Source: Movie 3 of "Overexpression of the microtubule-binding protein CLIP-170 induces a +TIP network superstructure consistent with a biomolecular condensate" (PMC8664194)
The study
The authors overexpress CLIP-170, a protein that tracks growing microtubule plus ends (a +TIP), in cultured cells. At low levels it labels microtubule ends as small "comets"; at higher levels it also appears in larger structures long known as "patches", whose physical nature was unclear. They study these patches with live imaging, immunostaining and photobleaching.

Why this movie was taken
To follow patches in living cells. NIH3T3 mouse fibroblasts were transiently transfected with GFP-CLIP-170 and filmed by confocal microscopy 24–27 h later. There is one grey channel: brightness reports GFP-CLIP-170. The two panels appear to be the same field, with annotations on the left and without on the right. The red box and magenta arrowhead mark places the authors want watched; the green arrowhead marks a photobleached site (when it was bleached relative to this clip is not stated). The printed clock runs from 0.0 to 30.0 s over 61 frames, about 0.5 s apart. Scale bar 5 µm.

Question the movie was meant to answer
How do GFP-CLIP-170 patches behave over time in living cells, and do their shape, number or position change?

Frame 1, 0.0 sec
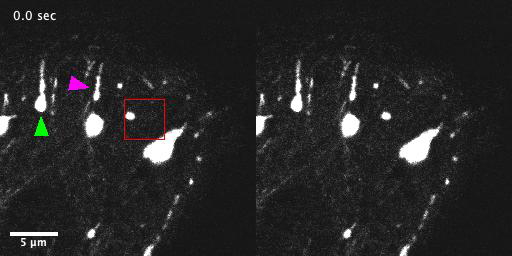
This fibroblast is making far more CLIP-170 than usual, and the protein is split between microtubules and large patches. CLIP-170 is an elongated dimer. Its CAP-Gly domains bind EB1 and tubulin tails, and at low levels it turns over rapidly on growing plus ends, producing comets that travel as the microtubule grows. Here, near the cell margin, thin GFP-CLIP-170 streaks and beaded lines probably mark microtubule ends or stretches of lattice, though one frame cannot show growth. Deeper in are the patches, from spots under 1 µm to a body about 5 µm long including its tail, all much brighter than the dim cytoplasm.

Their shapes are informative. The free-standing patch behind the magenta-marked streak is rounded, while others are teardrops drawn out into tails, as if spread along a filament, presumably a microtubule. That would fit a liquid-like condensate wetting microtubules, but solid aggregates, membrane-bound cargo or bundled microtubule ends remain possible. Motion should help separate these: liquid bodies should fuse, round up, deform or split, whereas solid aggregates should keep their shapes. The green-marked patch is already bright, so it is either not yet bleached or has recovered; this frame cannot say which. Signal in the large patches is saturated, hiding any internal structure.

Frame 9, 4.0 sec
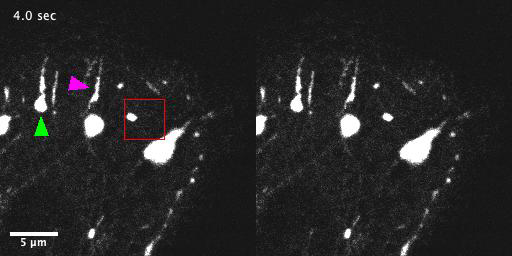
The patches are changing shape within seconds, more as soft material on microtubules would than as rigid aggregates, although none has clearly fused or split. The clearest case is the magenta-marked streak: its inner end begins as a compact bulb, but by about 3.5 s it has spread sideways into a foot that joins the faint neighbouring track leading toward the round patch. GFP-CLIP-170 is probably wetting or bridging a second microtubule, though a filament swinging into the bulb could look similar.

The small boxed patch draws out slightly on the side facing the large patch and shifts about 0.2 µm that way, too little to distinguish directed pulling from jiggling. The green-marked patch stays bright, with a narrower neck between its head and the bead on its tail. The largest patch keeps its teardrop form and its tail toward the margin, perhaps because its microtubule attachments hold it out of round.

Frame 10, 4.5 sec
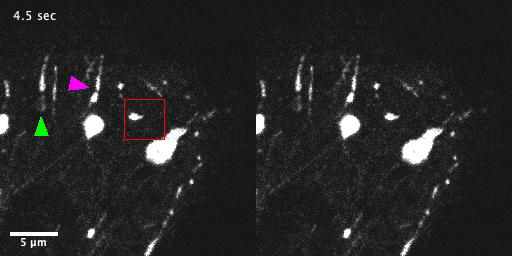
The green-marked patch has just been photobleached, so its disappearance is loss of GFP fluorescence; the CLIP-170 itself is presumably still there. The bright head drops to a faint trace and its tail loses about a quarter of its signal nearest the head, yet the rest stays lit toward the margin. The inner bead on the neighbouring track is lost too, probably caught in the same laser spot. The patch had therefore not been bleached before this point in the clip. Any later return of signal would mean that unbleached GFP-CLIP-170 is entering from the tail or cytoplasm.

Unbleached patches across the field also change shape far more than between any other two neighbouring frames, about as much as in 4–6 s of ordinary movement. Filming probably paused for the laser although the clock shows 0.5 s, so these changes need not be sudden, and some recovery may already be included in the trace. The boxed patch is now a spindle pointing toward the large patch, with its centre about 0.35 µm further that way, so a microtubule-based pull is possible. The large patch goes from a teardrop to a rounded body with a neck, the round patch gains a pointed inner end, and the magenta-marked foot gathers back into a bulb with a narrow neck. Its spreading was thus reversible, as expected for soft material.

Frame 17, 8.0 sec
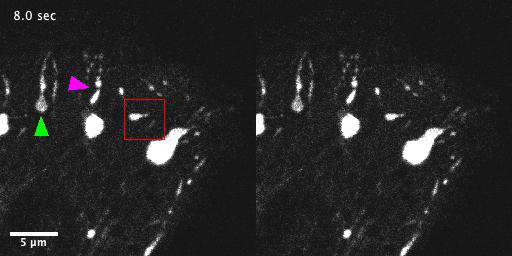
The bleached patch is refilling with fluorescent GFP-CLIP-170, so its molecules exchange within seconds. Signal climbs steadily from a faint trace to a clear teardrop in the same place, still dimmer than before bleaching. It returns across the whole head with no front advancing from the tail, which suggests supply from the surrounding cytoplasm, or fast mixing inside the patch. The tail, meanwhile, dims by roughly an eighth while the magenta-marked streak hardly fades, so it is probably giving up some of its GFP-CLIP-170 too. Rapid turnover argues against a solid aggregate, though binding and unbinding on a fixed scaffold could also produce it. Because the patch was saturated beforehand, the recovered fraction cannot be judged.

The magenta-marked streak is pinching: its neck thins until a rounded bead and an inner spindle are nearly separate, while the outer streak breaks into dim beads. A liquid coating on a filament would bead this way, but loss of CLIP-170 from a changing microtubule could contribute.

The boxed patch now draws out a thin tip while its blunt end hardly moves, so it is stretching more than travelling, probably along or by a microtubule.

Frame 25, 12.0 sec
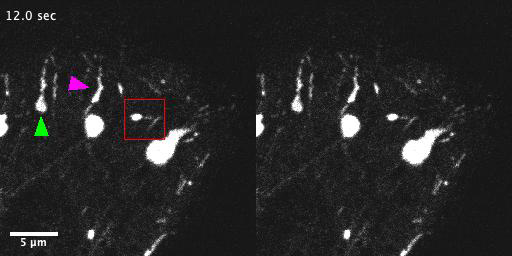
The patch material is rejoining and making new connections. The bead and spindle at the magenta mark, which had nearly pinched apart, merge within about 1.5 s into one continuous rod that later kinks. The neck therefore did not visibly break, and the pinching was reversible. Coalescence along a shared microtubule fits liquid-like behaviour, though CLIP-170 rebinding to the thin neck could look the same.

From about 9 s the round patch carries a small nub on the side facing this rod, and by 11.5–12 s a thin GFP-CLIP-170 strand links the two. Material is probably spreading along a microtubule, or a labelled microtubule is growing or swinging into place. The round patch itself keeps its rounded outline at 12 s, so this is bridging and not yet fusion.

The boxed patch's body shortens into an oval while its tip thins to a faint thread. A dim oblique streak on the side of the large patch lengthens toward the margin at the same time, and the two meet near 12 s. The streak is probably another microtubule, growing into contact or carrying more CLIP-170 than before. The body's centre has moved only about 0.1 µm, which weakens the idea of whole-patch transport.

The bleached head keeps brightening and is now nearly solid, confirming continued exchange.

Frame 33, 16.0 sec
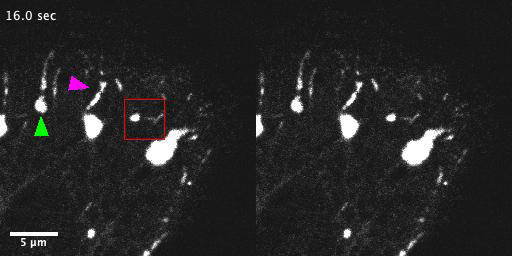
The round patch now deforms where it meets the strand, so this contact seems to be physical and not just overlap. From 12.5 to 14 s its near side flattens and a corner is drawn out toward the strand, while the marked rod straightens and the strand thickens with GFP-CLIP-170. This updates my last note, where the patch was still round. Wetting along a shared microtubule, or a microtubule pulling on soft material, would do this. Complete fusion does not follow: by 16 s the rod is thinner and beaded, and its junction with the patch has dimmed.

The boxed patch relaxes to nearly round by 14.5 s, then is slightly oval again. It ends about 0.15 µm back from the large patch, arguing against steady transport, though its faint thread persists.

Beside the rod, a short streak advances about 0.4 µm toward the margin and lengthens, perhaps a growing microtubule end. The bleached head is still gaining signal, more slowly than before, and its bright area is still widening, so exchange continues although saturation hides its full extent.

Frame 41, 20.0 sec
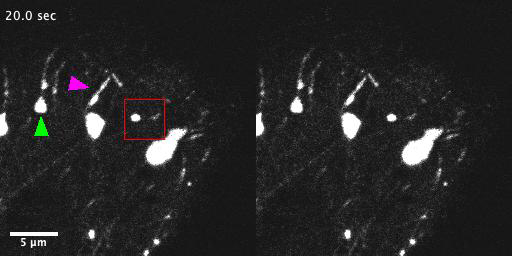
The patch material redistributes along a filament that now looks like a growing microtubule. The marked rod extends its outer end about 0.8 µm toward the margin, roughly 0.2 µm/s, within the range of microtubule growth measured in other mammalian cells (PMC3610906). It also thins into a straight streak, leaving a thicker bead beside the round patch. GFP-CLIP-170 is therefore probably on new lattice, although spreading or sliding along an existing microtubule could look similar. The neighbouring short streak advances too, and by 20 s the outer ends meet or cross.

The round patch remains angular beside the dim junction, with no fusion. If it is liquid, attached microtubules may be holding it out of round. The large patch's thin tail draws back into a broader, blunter neck, again showing soft material.

The boxed patch stays nearly round and barely moves. Its thread is now only just above the cytoplasm, as if most of the drawn-out material has gone back to the body or dispersed. The bleached head gains a little more signal and levels off near 19 s, close to its displayed level before the bleach, though saturation prevents reading this as full recovery.

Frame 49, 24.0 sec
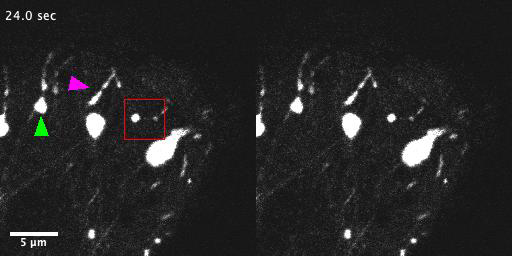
A growing-end-like streak reaches the bleached head, while the round patch relaxes after losing its own link. The dim streak comes from the cell interior at about 0.2 µm/s, touches the head's inner end by about 22.5–23 s and stays joined to it at 24 s as a short tail. Probably a microtubule end has run into the patch, though a filament passing above or below it could look the same.

The round patch's drawn-out corner retracts, and by 24 s its near side is a smooth dome with a clear gap to the rod, as soft material would do when a pull is released. The opposite end still tapers, with a faint thread below it, probably a remaining microtubule attachment. Contact therefore ended without fusion.

The rod's outer end advances only about 0.3 µm, so extension has slowed. Its inner bead elongates, then the rod becomes beaded again by 23.5 s, while the neighbouring streak condenses into a bead at its inner end. A liquid coating breaking up would do this, as would uneven CLIP-170 loss.

The boxed patch rounds up in place. Beside it, a dim streak extends about 0.9 µm toward the margin, leaving a dot behind; 0.2 µm/s again suits a growing microtubule end. The large patch's blunt neck thins and bends again, so its retraction was temporary.

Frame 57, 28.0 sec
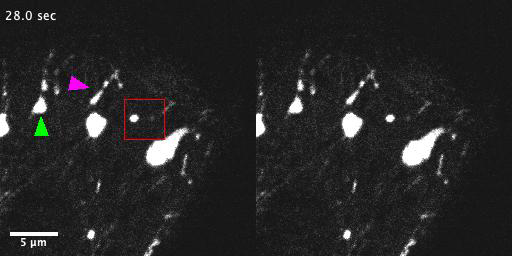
The CLIP-170 patches keep reshaping in place, and the clearest new case is the bleached head. On the inner side, where the streak joined it, its corner is drawn out by about 0.5 µm between 24 and 28 s, turning a rounded head into a triangle. A microtubule pulling on soft material, or the material wetting that filament, would do this.

Beside the boxed patch, the dim streak lengthens toward the margin until, by about 26 s, it meets a faint streak lying across its path, and the two then form a bent shape. The dot it left behind fades, but the streak's own rear hardly moves. It therefore looks less like a compact travelling comet than like GFP-CLIP-170 spread along a lengthening microtubule. Behind the round patch, another streak moves about 1 µm toward it, mostly before 26 s, then slows and brightens.

The marked rod hardly extends. It narrows into a spindle and outer bead by 26 s, yet a thin bridge persists and the spindle elongates again. The round patch's tapered inner end blunts and a small peak forms facing the rod, but a gap remains, so they still have not fused. The large patch's neck smooths into a narrower teardrop tail.

Near the lower margin, two separate spots become a nearly continuous beaded streak, possibly by coalescence along a shared microtubule, although material entering from outside the field could contribute.

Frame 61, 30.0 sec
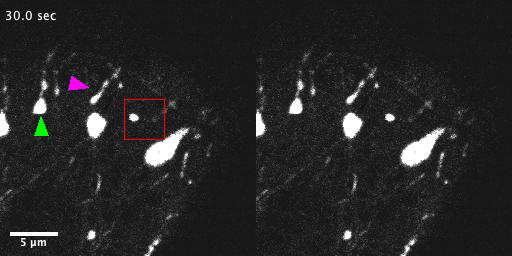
By the end of the clip the patches are still deforming without fusing. The bleached head keeps its triangular shape, and a thin strand of GFP-CLIP-170 grows clearer between its tip and the bead on its tail, so material is again spanning that neck. The large patch draws out slightly: its tail straightens and narrows to a point toward the margin, as soft material pulled along an attached microtubule would. Behind the round patch, a streak's front advances about 0.5 µm toward it while its rear hardly moves, so the streak lengthens and curves. This suggests CLIP-170 on a bending, probably growing microtubule. The dim streak beside the boxed patch stops advancing, and a brighter knot forms where it meets the streak across its path. CLIP-170 may be gathering at a crossing of two microtubules, or the two signals may simply overlap.

The neighbouring streak loses its link to the marked rod and leaves an isolated bead, while the rod remains a beaded chain, still separated from the round patch. The boxed patch barely changes.

Over 30 s, rapid recovery after bleaching, reversible stretching and rejoining of small bodies together favour liquid-like condensates on microtubules over rigid aggregates. Without a microtubule label or clear fusion of large patches, this remains an inference.

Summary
Overexpressed GFP-CLIP-170 divides between thin streaks, probably on microtubules, and much brighter patches, with dim protein in the cytoplasm. At 0.0 s several patches already have tails, as if material were spread along filaments. The green-marked head is first seen bleached at 4.5 s, is a clear teardrop again by 8 s, and levels off near 19 s, so fluorescent CLIP-170 enters within seconds. All shapes jump between 4.0 and 4.5 s by as much as in 4–6 s of normal movement, so filming probably paused for the laser.

Patches also deform reversibly. The boxed patch is stretched by 4.5 s, its thread meets a lengthening streak near 12 s, and it is round at 24 s. The magenta-marked streak nearly pinches apart by 8 s, then rejoins. A strand links it to the round patch at 11.5–12 s; that patch is angular at 16 s and smooth, with a gap, at 24 s. The large patch changes from teardrop to rounded body with a neck, then back to a teardrop by 30 s. A streak from the cell interior reaches the bleached head near 23 s, and the head is then drawn into a triangle. Several dim streaks advance at about 0.2–0.3 µm/s, consistent with growing microtubule ends.

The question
The movie answers partly. It clearly shows that patches change shape within seconds (boxed patch at 0.0, 8 and 24 s; large patch at 0.0, 16 and 30 s; bleached head at 22 and 28 s). Position changes little: large bodies stay in place, and the boxed patch shifts a few tenths of a micrometre without sustained transport. The number of large patches in view does not change; small bodies on streaks nearly separate, rejoin or bead, but no large patches fuse or split. Recovery after the bleach shows exchange. Together these favour liquid-like condensates over rigid aggregates, but do not prove it: saturation prevents measuring the recovered fraction, the likely pause leaves the start of recovery unknown, and microtubules are unlabelled.

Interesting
1. The round patch and marked rod appear to touch, then part without fusing (11.5–24 s). Attached microtubules may hold them apart, or they may lie at different depths. Confidence is moderate for contact, low for cause. Fast volumetric imaging with labelled microtubules, before and after nocodazole, would test this.

2. A probable microtubule end meets the bleached head, which then stretches toward it (23–28 s). The boxed patch likewise stretches into a thread and rounds up. A microtubule may pull on the material, or the material may wet the filament. I am confident of the shape changes and their order, not of the force. Two-colour imaging with CLIP-170 CAP-Gly mutants or dynein inhibition could separate these.

3. The bleached head recovers without an obvious front from its tail, yet the tail dims as the head refills. Cytoplasm and tail may both supply it, with rapid mixing inside hiding tail entry. Confidence is moderate. Unsaturated half-patch bleaching would measure internal mixing; bleaching the tail alone would test its contribution.

